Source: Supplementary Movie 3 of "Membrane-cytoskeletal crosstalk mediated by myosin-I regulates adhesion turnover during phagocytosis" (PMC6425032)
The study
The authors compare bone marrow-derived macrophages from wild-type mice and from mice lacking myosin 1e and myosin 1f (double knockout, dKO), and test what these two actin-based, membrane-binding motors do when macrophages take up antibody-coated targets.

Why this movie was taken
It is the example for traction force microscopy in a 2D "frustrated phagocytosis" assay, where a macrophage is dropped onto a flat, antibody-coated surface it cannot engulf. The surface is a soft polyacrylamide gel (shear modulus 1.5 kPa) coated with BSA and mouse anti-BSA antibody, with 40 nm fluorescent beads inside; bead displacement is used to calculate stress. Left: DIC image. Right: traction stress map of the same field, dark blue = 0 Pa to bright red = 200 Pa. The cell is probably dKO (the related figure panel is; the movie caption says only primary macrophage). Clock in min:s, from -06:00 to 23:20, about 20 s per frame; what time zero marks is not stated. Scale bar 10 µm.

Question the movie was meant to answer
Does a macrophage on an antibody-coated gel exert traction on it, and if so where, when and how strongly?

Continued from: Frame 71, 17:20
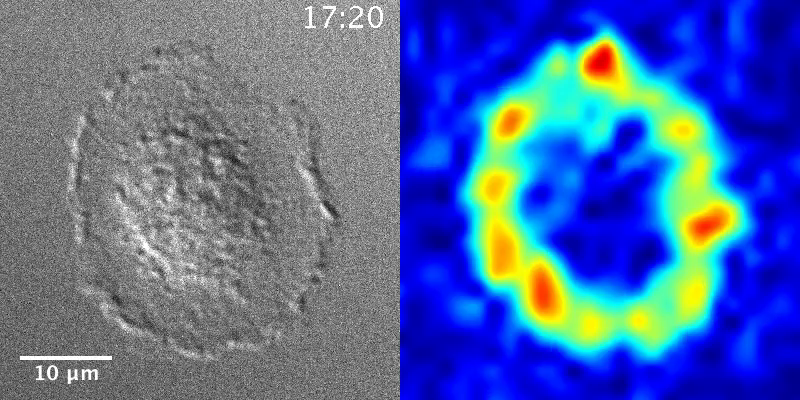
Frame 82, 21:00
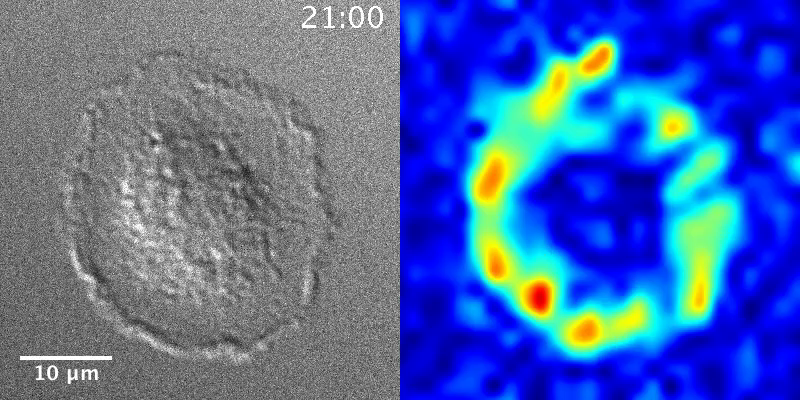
The macrophage pulls hardest around 18:40–19:20 and then loses grip on part of its rim. Its top exceeded 200 Pa until 19:20 and its right flank did so at 18:40, then more of the left and bottom rim joined in, so contractile output probably rose across much of the cell. At the top, load spread along the rim by 19:40, perhaps as neighbouring adhesions shared it, then fell to about 150 Pa.

The footprint stays near 29–33 µm overall, but the notch between top and right flank deepened to about 3–4 µm by 19:00 and stayed open until 20:20. Stress along its upper side fell from about 180 to 100 Pa or less, so the edge probably recoiled where adhesions released. By 21:00 a new ruffle was entering the notch.

The right-flank site held its place for three minutes, then dropped from about 190 to 105 Pa within 40 s, leaving that side of the ring broken. The margin there softened from a sharp ridge but, unlike the notch, did not retract, so enough attachment remains to hold the edge. Adhesions probably slipped or lost their link to actin. Because grips on the opposite side stayed near 150–180 Pa, fading myosin II activity throughout the cell cannot be the sole cause.

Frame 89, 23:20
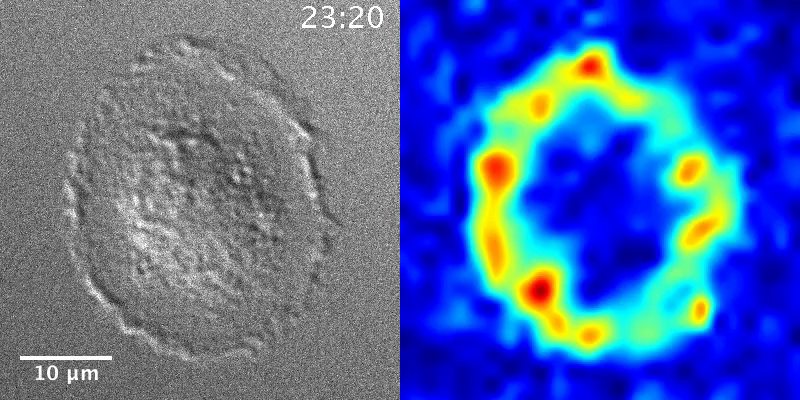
The macrophage pushes its retracted margin back out and regains its grip on the weakened right flank. Between its top and right flank, the ruffled lamella advanced about 2–3 µm and refilled the notch by 23:20, probably by renewed actin assembly. Along the notch's upper side stress stayed near 100 Pa until 22:40 and rose to about 140–150 Pa only from 23:00, so protrusion led and grip followed, as it had when the cell first spread.

On the right flank, stress rose from about 100 to 170–190 Pa within 20–40 s and stayed high until 23:00, then split into two sites near 150 Pa. The edge there had held throughout, so the earlier loss was probably a reversible slip between actin and existing attachments rather than detachment. The strongest lower-left grip fell from about 190 to 130 Pa by 22:40 as the left-flank grip above it peaked, then recovered in place as that one eased. Neighbouring adhesions may share load, though independent cycling would look similar.

The footprint ends at about 29–35 µm. The movie closes with this macrophage still pulling strongly in a nearly closed ring just inside its margin, around a quiet centre. Without a wild-type comparison, it cannot show what myosin 1e and 1f contribute.

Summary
A macrophage treats the IgG-coated gel as a target too large to swallow. From other work, Fcγ receptors that bind IgG recruit Syk and drive actin remodelling (PMC4789268), which pushes the membrane outward, while actin flow, with or without myosin II, loads adhesions. In this movie, macrophages drifted past until about –03:20, when one lingered. It remained rounded and loosely held, sliding intermittently, until 00:00. At 00:20 it pushed ruffles from one side and the first plausible stress appeared beneath them. By 01:40 a thin lamella encircled the cell, and by 02:00 a broken but nearly complete ring of traction lay inside its edge. The cell flattened and widened from about 21 µm at 02:00 to 28–31 µm at 06:20, then spread slowly to 31–35 µm by 13:40 and stopped gaining ground. Peak stress rose from about 125–130 Pa at 02:00 to 200 Pa, the top of the scale, by 04:00. Thereafter the ring persisted to 23:20 while individual grips weakened, recovered or shifted load. Between the cell's top and right flank, the margin drew in 3–4 µm from about 16:20 to 19:00 as stress there fell, then was pushed back out from 20:40 to 23:20.

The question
The movie answers clearly, for this one cell, that a macrophage pulls on an antibody-coated gel. Before contact, stress was scattered noise, occasionally reaching about 70 Pa (–03:40, –03:00). Traction was provisional at 00:20, convincing by 01:00 and unmistakable by 02:00. It lies in a ring, mostly 2–4 µm inside the margin, around a quiet centre (06:20, 23:20). Sites commonly reach 150–200 Pa and sometimes exceed the scale, so the true maximum is unknown. The map shows magnitude only, so inward pulling is inferred, and it covers forces tangential to the gel; around deformable beads, forces normal to the target were about sevenfold larger (PMC8585483). With an uncertain genotype and no wild-type comparison, the movie says nothing about what myosin 1e and 1f contribute.

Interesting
First, strong traction outlasts spreading: the ring persists after 13:40 with almost no net gain in area, and stress summed over the map is highest at 19:00. Actin flow may keep loading adhesions once protrusion is balanced; myosin II inhibition is reported to have limited effect on tangential traction in this kind of assay (PMC8585483). The observation is firm, the mechanism a guess. Imaging labelled actin and myosin II during traction mapping, with acute inhibition of myosin II or Arp2/3 after spreading, would test it.

Second, the cell lost grip in two ways. The right-flank site fell from about 190 to 105 Pa within 40 s before 21:00, yet the edge held and stress soon recovered, as if actin slipped on adhesions that stayed. Between the top and right flank, stress fell and the edge retracted, then protrusion returned about two minutes before strong stress did, as if adhesions there were lost and rebuilt. I am moderately sure of this contrast. Imaging talin or vinculin with actin flow would show whether adhesions remain in each place.

Third, the ring grew between 04:00 and 06:20 while one strong grip stayed fixed and another formed nearby and shifted outward. The cell may add new grips rather than drag all the old ones; this is suggestive only. Tracking paxillin-labelled adhesions and integrin-blocking experiments would test it.

